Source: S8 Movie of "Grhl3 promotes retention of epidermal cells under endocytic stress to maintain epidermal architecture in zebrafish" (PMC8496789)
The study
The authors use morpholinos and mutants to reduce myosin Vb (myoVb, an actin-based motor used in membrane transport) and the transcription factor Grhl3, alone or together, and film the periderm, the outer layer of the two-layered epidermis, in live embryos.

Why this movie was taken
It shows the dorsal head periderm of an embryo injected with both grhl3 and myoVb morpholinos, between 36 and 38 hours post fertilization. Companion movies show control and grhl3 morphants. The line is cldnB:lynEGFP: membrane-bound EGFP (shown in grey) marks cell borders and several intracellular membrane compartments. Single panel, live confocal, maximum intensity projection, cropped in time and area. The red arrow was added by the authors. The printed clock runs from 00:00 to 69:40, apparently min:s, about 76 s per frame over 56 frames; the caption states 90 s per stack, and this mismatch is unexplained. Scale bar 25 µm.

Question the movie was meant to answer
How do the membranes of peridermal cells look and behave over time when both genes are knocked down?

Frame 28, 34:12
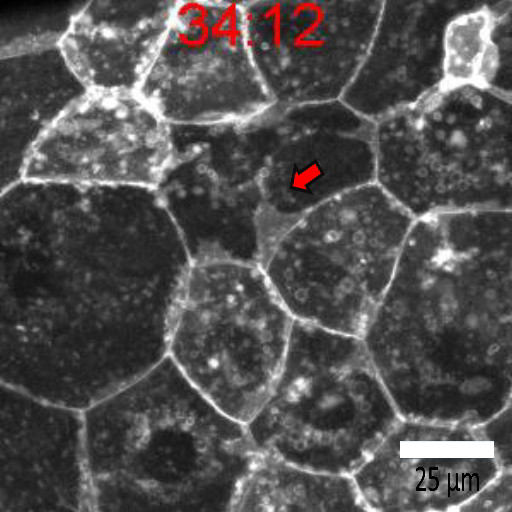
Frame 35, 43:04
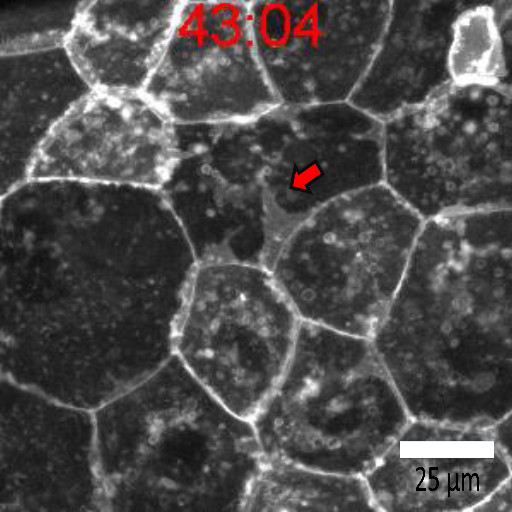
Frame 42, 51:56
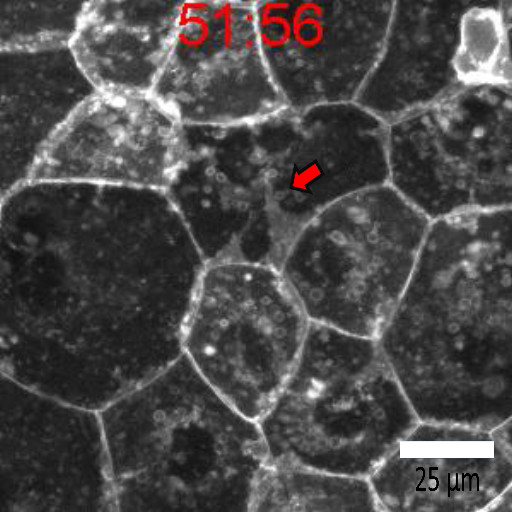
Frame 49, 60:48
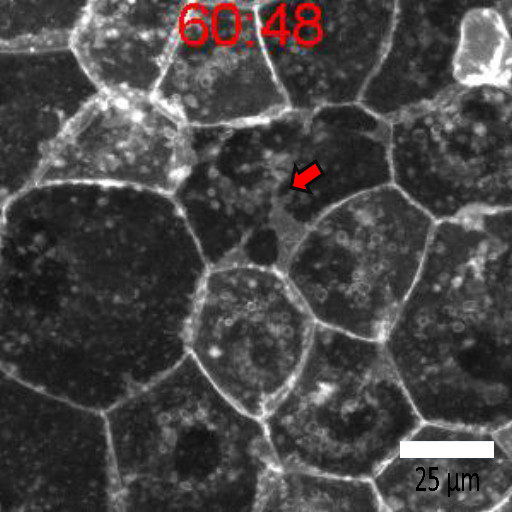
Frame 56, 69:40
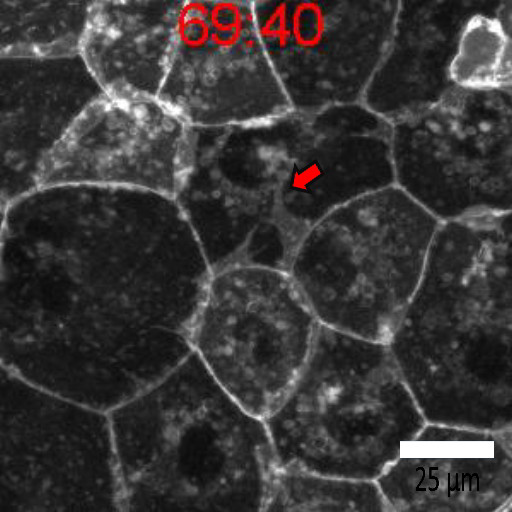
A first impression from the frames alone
Lateral borders of the vesicle-rich cell open into broad bands on both sides, as if its apical and basal outlines are separating. Seen: early on this cell has mostly single, thick borders. From about 49:24 the border on its outer side and the one facing the dark cell become grey bands a few micrometres wide, each bounded by two lines, while its lower border stays a single line and bows upward into it. Inference: because bands open on opposite sides, a simple tilt of the field explains this poorly, since tilt should widen the two sides in opposite senses relative to the cell. Sloping side walls would fit apical constriction, a spreading basal skirt, or early loading for extrusion. The notes follow only the arched lower border. The other double-morphant field reportedly shows rounding and extrusion, so this could be an early, incomplete step towards that outcome, but nothing is expelled here.

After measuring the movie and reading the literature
Skin cell's broad edges are probably membrane skirts
In fish embryo skin lacking two genes, one vesicle-filled surface cell shows broad grey rims on two sides, which most resemble the moving membrane skirts the authors already describe in this movie, and nothing measured points to the cell being expelled.

The test that would settle this, z-sections with an apical marker, cannot be run on a projection. What follows concerns one cell.

The vesicle-rich cell does show grey, two-edged rims on its outer side and on the side facing the dark cell, with a thin, upward-bowed lower border. They do not open together at frame 40. On the left, the band is wider late than at frames 28-33 at 4-5 of 9 positions and narrower at 2 of 9, a patchy gain of around 1 µm that begins earlier. On the right it is wider at 1 of 8 and narrower at 5-6 of 8; it was already broad. One threshold does show right widening relative to frames 16-21 (6 of 8), where saturated vesicles distort the profile. Vesicle clearing and bleaching therefore account for part of the impression.

Apical constriction or early extrusion is not supported, but not excluded. The lower chord lengthens from 34.3 to 36.3 µm. The hand-drawn inner area does not change, with an error large enough to hide about 16%; the apparent outer growth is also within error, and I no longer lean on it. The cell does not round, whereas extruding cells in the paper become circular and those in S2 sit in bright rosettes.

Tilt is unlikely as the main cause but keeps some weight. Which left line is apical is uncertain, and one tilt could fit both sides if it is the outer one. Of seven comparison borders, two widened transiently and one late, two stayed flat and two narrowed, so there was no common widening. Most drift was early.

The simplest account is basolateral skirts. The right side has the form expected: a smooth junction line with a ruffled sheet outside it. Other cells in the field have similar bands and skirts, as does the grhl3 morphant movie, while control borders are mostly thin. That contrast rests on one movie per genotype and a measure inflated by vesicles. The left side may be a sloping wall or a neighbour's overlap.

The source paper already reports abundant, motile basolateral projections in S8, and S3D shows what looks like this field. Double morphants lack rounded cells in Fig 4. PMC4169241 describes basolateral ruffles in the same line and PMC2700972 basal protrusions touching neighbours. What is left is one cell whose thin border faces the large cell. The cause, including weak adhesion, is untested here.

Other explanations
1. Apical constriction or loading for extrusion (about 0.1). For: left inner edge moves inward by about 2 µm. Against: no detectable fall in inner area, but the error would hide a loss of up to about 16%, so this is absence of support, not exclusion; chord does not shorten; no rounding, whereas the paper's extruding cells (at 50 hpf) reach high circularity first and double morphants at 48 hpf have 2 of 100 cells above the threshold (Fig 4U).
2. Tilt or curvature as main cause (about 0.1). For: large drift; start at the field edge; if the left outer line is apical, both sides fit one tilt, so the first reader's opposite-sides argument is not decisive. Also for: 2 of 7 comparison borders widened transiently (pent right-low 3.1 to 4.7 then 3.6; pent left 3.6 to 4.3 then 3.6 µm) and 'dark right' rose late from 2.0 to 2.8 µm. Against: 'round right' and 'dark/large' stay within 0.4 µm, 'lower left' and 'pent top' narrow; most drift comes early; median height is about 2.2 µm (Fig 6F, 48 hpf, a later stage).
3. Bleaching and vesicle clearing alone (about 0.15). Fits the right side well (narrower at 5-6 of 8); fits the left less well (wider at 4-5 of 9).
4. A neighbour's skirt on the left: not excluded; same class of behaviour.

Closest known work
Nearest: PMC8496789 (source, opened): same movie and same class of motile basolateral projections; what is left is this cell's two bands and its skirt-poor lower border. PMC4169241 (passages opened): basolateral ruffles in wild-type periderm at 18-26 hpf in the same line, lost in myoVb morphants, with apical area shrinking more than basolateral; a precedent for apical-basal mismatch, in single morphants. PMC2700972 (passages opened): basal protrusions in contact with the basal side of neighbouring EVL cells, by TEM; earlier stage, other gene. Abstracts only, not opened: PMC7815704, PMC7688310, PMC5730563.

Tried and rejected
Single-position widths replaced by 9 left, 8 right and 7 lower positions at three thresholds. Hand-outline area growth, first read as evidence of outward spreading, withdrawn after the error estimate. Watershed border widths include false borders through vesicles in the main movie; only the gross contrast is used. No near-identical consecutive frames. S2, S4, S5 border widths not measured; S4 is up to 16% saturated.

